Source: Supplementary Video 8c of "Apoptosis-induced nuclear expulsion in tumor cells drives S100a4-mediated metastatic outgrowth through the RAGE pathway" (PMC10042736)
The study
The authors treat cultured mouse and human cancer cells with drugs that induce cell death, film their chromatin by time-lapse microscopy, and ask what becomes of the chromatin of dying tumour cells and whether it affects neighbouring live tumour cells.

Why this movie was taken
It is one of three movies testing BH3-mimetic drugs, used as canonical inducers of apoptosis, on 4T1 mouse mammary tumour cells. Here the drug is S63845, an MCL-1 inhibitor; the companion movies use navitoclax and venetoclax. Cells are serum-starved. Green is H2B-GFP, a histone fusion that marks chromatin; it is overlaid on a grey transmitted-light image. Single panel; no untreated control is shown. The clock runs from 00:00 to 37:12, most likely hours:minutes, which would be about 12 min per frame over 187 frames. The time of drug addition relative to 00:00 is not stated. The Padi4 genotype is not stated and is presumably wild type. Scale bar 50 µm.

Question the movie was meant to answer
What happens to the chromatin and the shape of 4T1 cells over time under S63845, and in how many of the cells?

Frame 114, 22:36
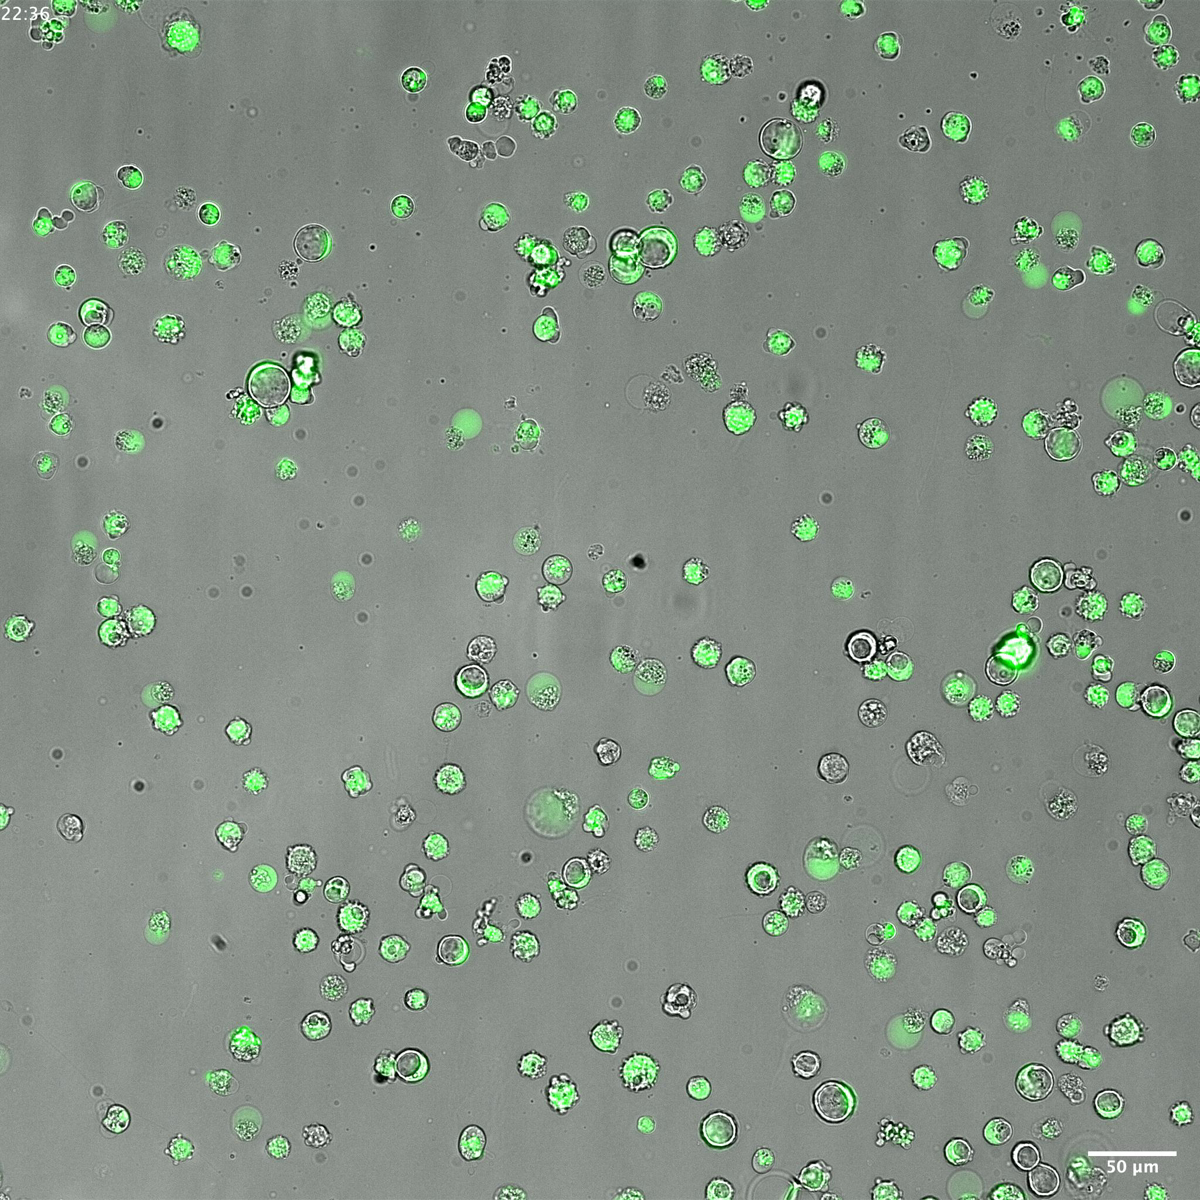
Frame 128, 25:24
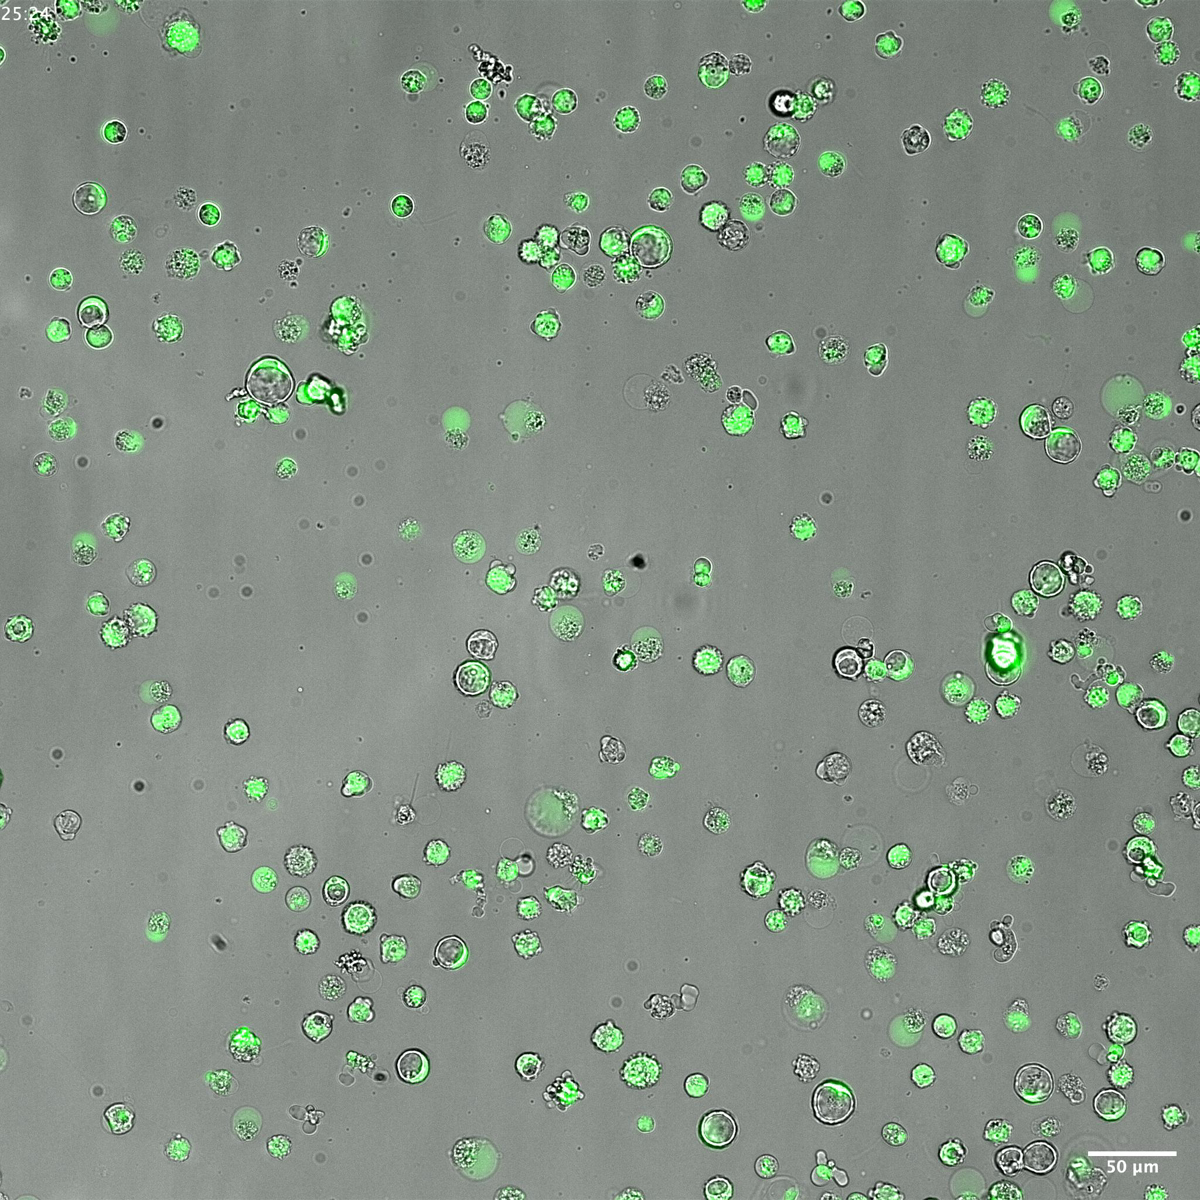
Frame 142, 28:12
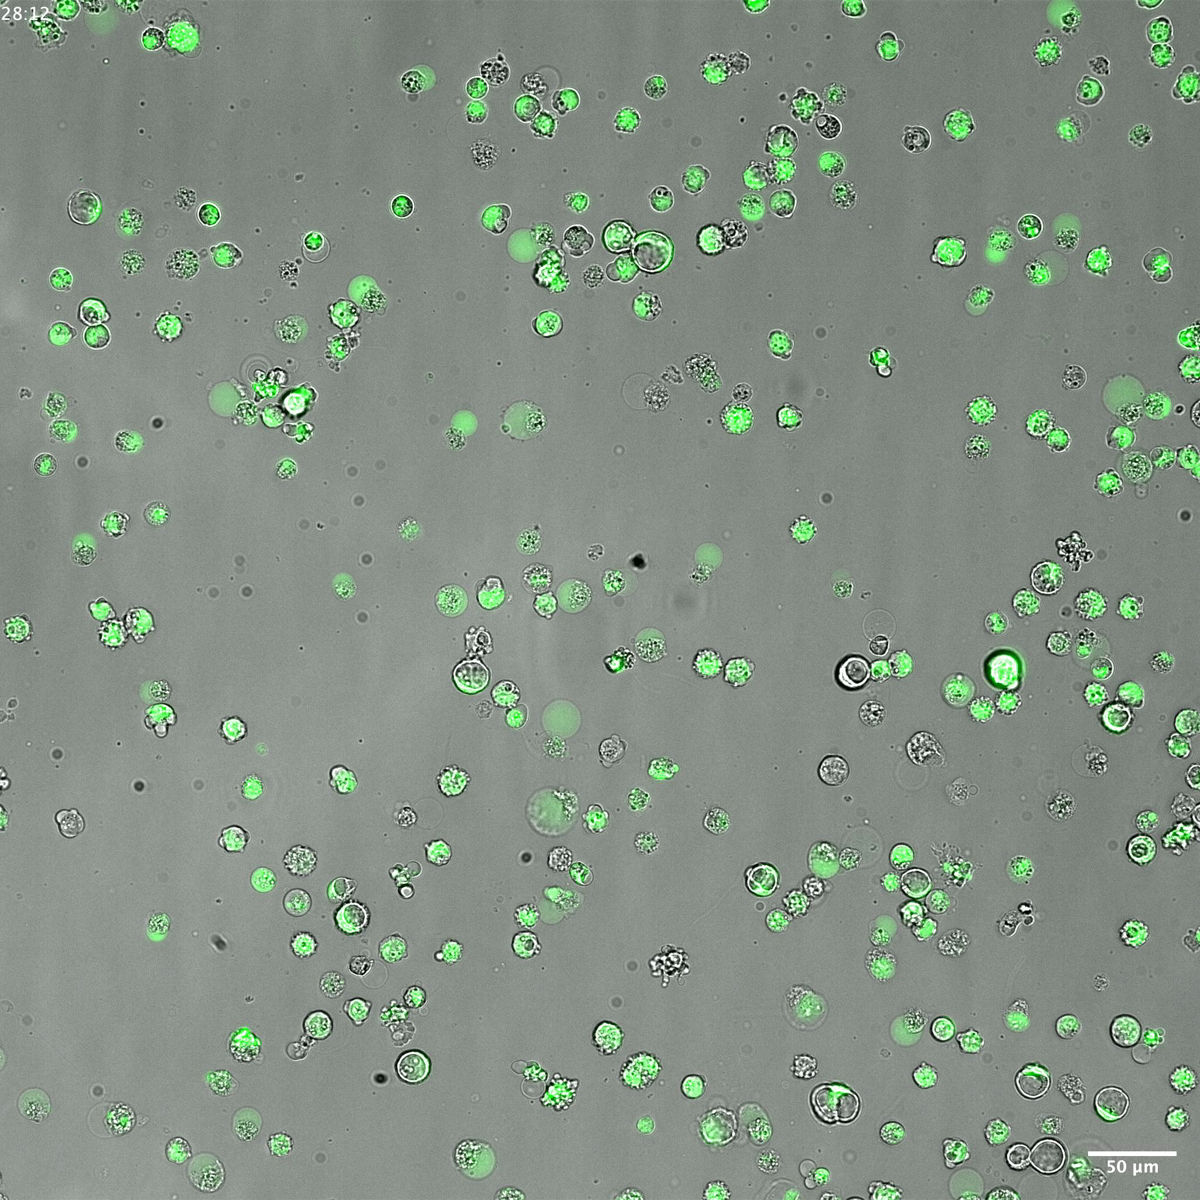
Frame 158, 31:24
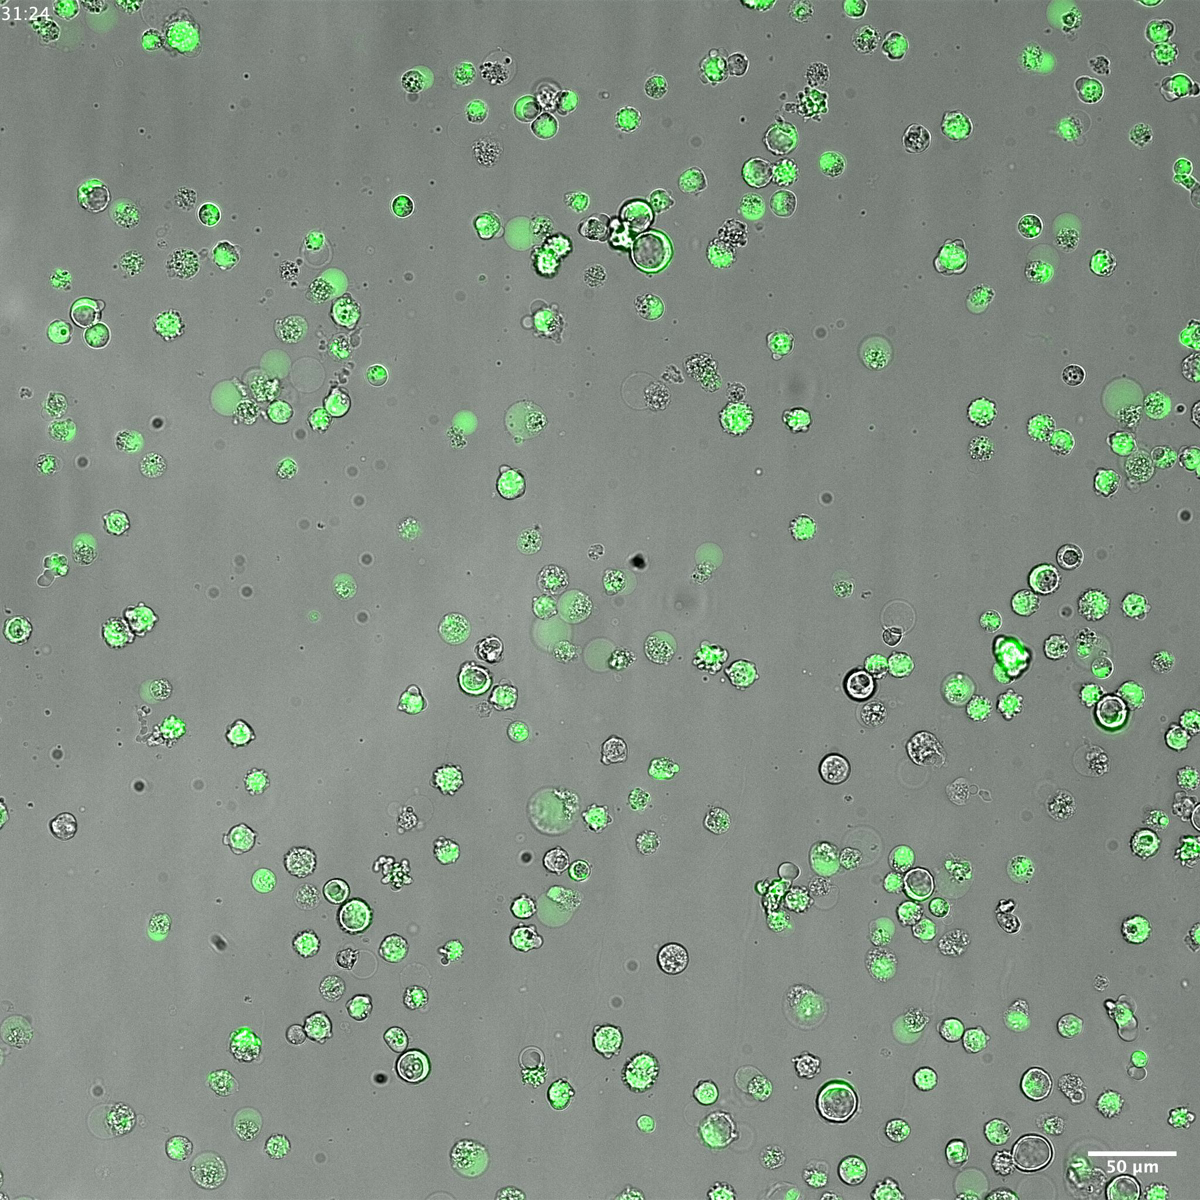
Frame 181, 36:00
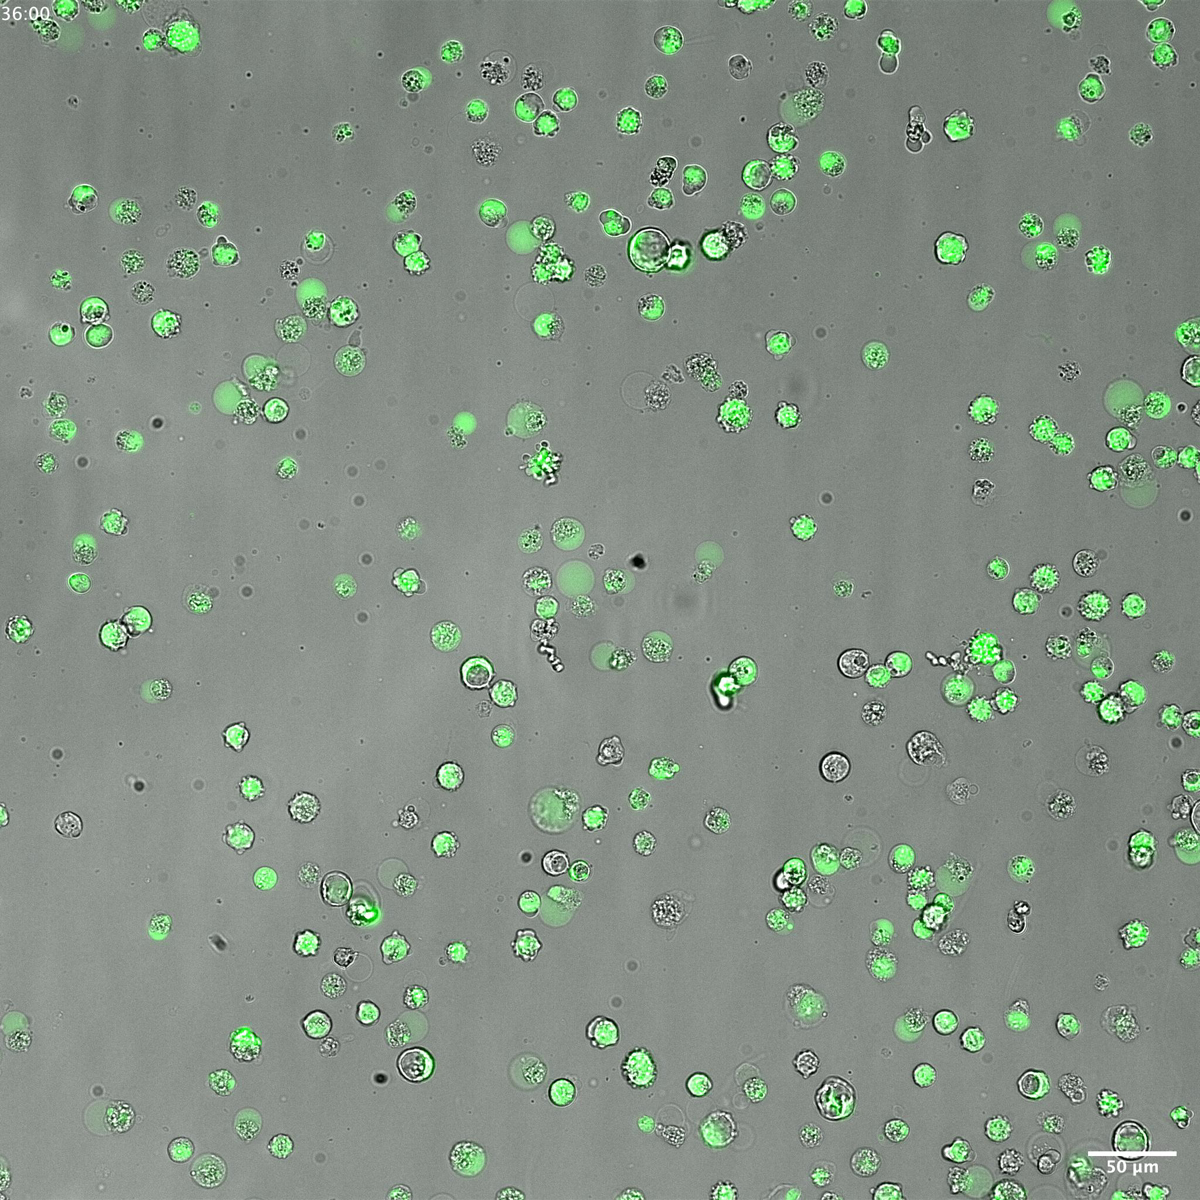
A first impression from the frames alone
Two nearby releases differ: one lobe lasts over ten hours, the other nearly vanishes within about an hour. Seen: a small isolated cell with compact H2B-GFP at frame 114 is an even, lobe-like body at 117. By 123 only a small, very dim remnant is left, and it stays dim to the end. A nearby cell, two-lobed at 128, carries an even lobe by 133 that keeps its signal to frame 187. The notes stress that lobes retain histone, so the vanishing one is an exception. Inference: the retained lobe may be membrane-enclosed or a cohesive gel, while the other tore open or was digested and lost its chromatin to the medium. Only the second kind would put free chromatin in contact with neighbouring cells.

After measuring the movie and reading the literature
One dying cell's histone-filled bubble empties slowly
Two neighbouring dying tumour cells each push out a smooth round bubble of fluorescent histone; one keeps about 70% of its brightness for ten hours, while the other fades over hours to under a fifth although its faint outline can still be seen.

No membrane dye, DNA dye or nuclease was used in these movies, so what bounds the lobes and how they lose signal are inferred. What can be seen is this.

When 4T1 cells die under S63845, many put out a smooth, round lobe evenly filled with H2B-GFP. The first reader picked two neighbours and saw one lobe fade and one last. The contrast is real; the stated time is wrong. Cell A carries an even lobe from frame 115; cell B bursts at frames 131-132 into a larger one. A's lobe brightness falls smoothly: 72% left after one hour, 53% after two, 29% after five, 15% after ten; B keeps 93%, 86%, 74% and 71%. With a disc that follows the retracting lobe, A still has 67% at frame 123 and ends at 17%. B is not perfectly stable: it shrinks, and its summed signal ends at 53%, against 7% for A. The body under A's lobe changes little after frame 120 while the lobe falls about ten-fold, so bleaching and focus do not explain it.

Averaged transmitted-light frames show a continuous visible arc around both lobes, and A's remains, fainter, at frames 175-187. The side behind the body is hidden. A wide tear should empty such a lobe within a frame, so slow escape through a leaky envelope fits best. A dissolving gel and loss of projected signal by shrinkage are not excluded.

Only 1 of 24 long-tracked lobes, A itself, fell below half in five hours, but this list favours long-lived lobes and seven of them brightened by over a fifth. A wider search and inspection by eye left two more clear fading lobes, one in this movie and one under venetoclax, none under navitoclax. Both shrink as they fade. A further lobe faded slowly to 30 from 73. This looks like a continuum, and two classes are not established. Lobe size does not predict retention.

The paper calls these events nuclear expulsion or bursting and plots chromatin area, not lobe content or lifetime; the panels it cites for S63845 plot navitoclax. The nearest known result is lipid membrane in expulsion products; uneven leakiness of apoptotic bodies and of cells in secondary necrosis is also known. What is left as new is the time course in three lobes, one with its outline shown to persist. It cautions that H2B-GFP area need not equal chromatin free to touch neighbours, but does not show it.

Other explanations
1. A has torn widely open and dumped its chromatin (reader's version): about 8%. For: signal is lost; the side behind the body is hidden. Against: smooth loss over hours with a visible outline; a large tear should empty 11 µm of soluble protein within one 12-min frame (inference). A small hole is the leaky-envelope reading.
2. Lobes are cohesive gels and A's is slowly digested or dissolves: about 18%. For: not tested by any dye; nucleases and proteases act in dying cells; a gel edge can also show an outline. Against: even fill and a thin balloon-like outline. Not excluded.
3. Retraction, rotation or thinning lowers projected signal: about 12% as the main cause in A. For: A, B, C and D all shrink or sink. Against: A falls to 17% even with a following disc.
4. Bleaching, focus or display scaling: about 2%. Against: flat body signal, stable field mean, other lobes constant or rising.
5. Small lobes leak faster: not supported, rho 0.08, p 0.70, n 24.

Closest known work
Nearest: PMC12317086 (opened, passages; Sci Rep 2025, tumour nuclear-expulsion products): CellMask staining finds lipid membrane in these products in two human lines. Same products, supports an envelope; fixed material, no leak over time.
PMC10042736 (source, opened, passages): same lobes, read as expelled chromatin and scored by area.
PMC12401683 (opened, passages): individual apoptotic bodies are intact or lysed to 4 kDa dextran, regulated by NINJ1, after BH3-mimetics in macrophages. Same idea; other cells, 1-5 µm vesicles.
PMC8720079 (opened, passages): strong cell-to-cell heterogeneity of dextran loss in secondary necrosis, independent of GSDME; flow cytometry.
PMC10657445 (opened, passages): NINJ1 promotes large-molecule release in secondary necrosis; no lobes.
What is left as new: only the time course of histone-GFP loss from single lobes, in 3 clear cases, one with its outline shown to persist.

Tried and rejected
Two classes: not shown. Of 24 long tracks with 5 h of data, only A (1 of 24) fell below 0.5; B 0.73, track 10 0.81; median 0.99. The list is biased to long-lived lobes (it misses C) and was not fully hand-checked; some tracks overlap cell bodies. 7 of 24 rose above 1.2, so disc brightness is not amount. Track 6 fell from 37 to about 10, but a neighbour overlapped it.
Wider automatic search, below 0.5 at +5 h: 8 of 37 (main), 4 of 30 (navitoclax), 3 of 20 (venetoclax). In image strips most were moving cells, faint or empty rings, or turning lobes; A, C and D were kept by eye. No rate is claimed.
Not used: total signal across bursting, clipped at 255. Automated ring radius for A jumped between solutions and was discarded, so its shrinkage is read by eye.
Padi4-knockout Video 5 shows faint rings with little green against green-filled ones in wild-type Video 2: by eye, not counted, and the Video 5 caption conflicts on the drug.

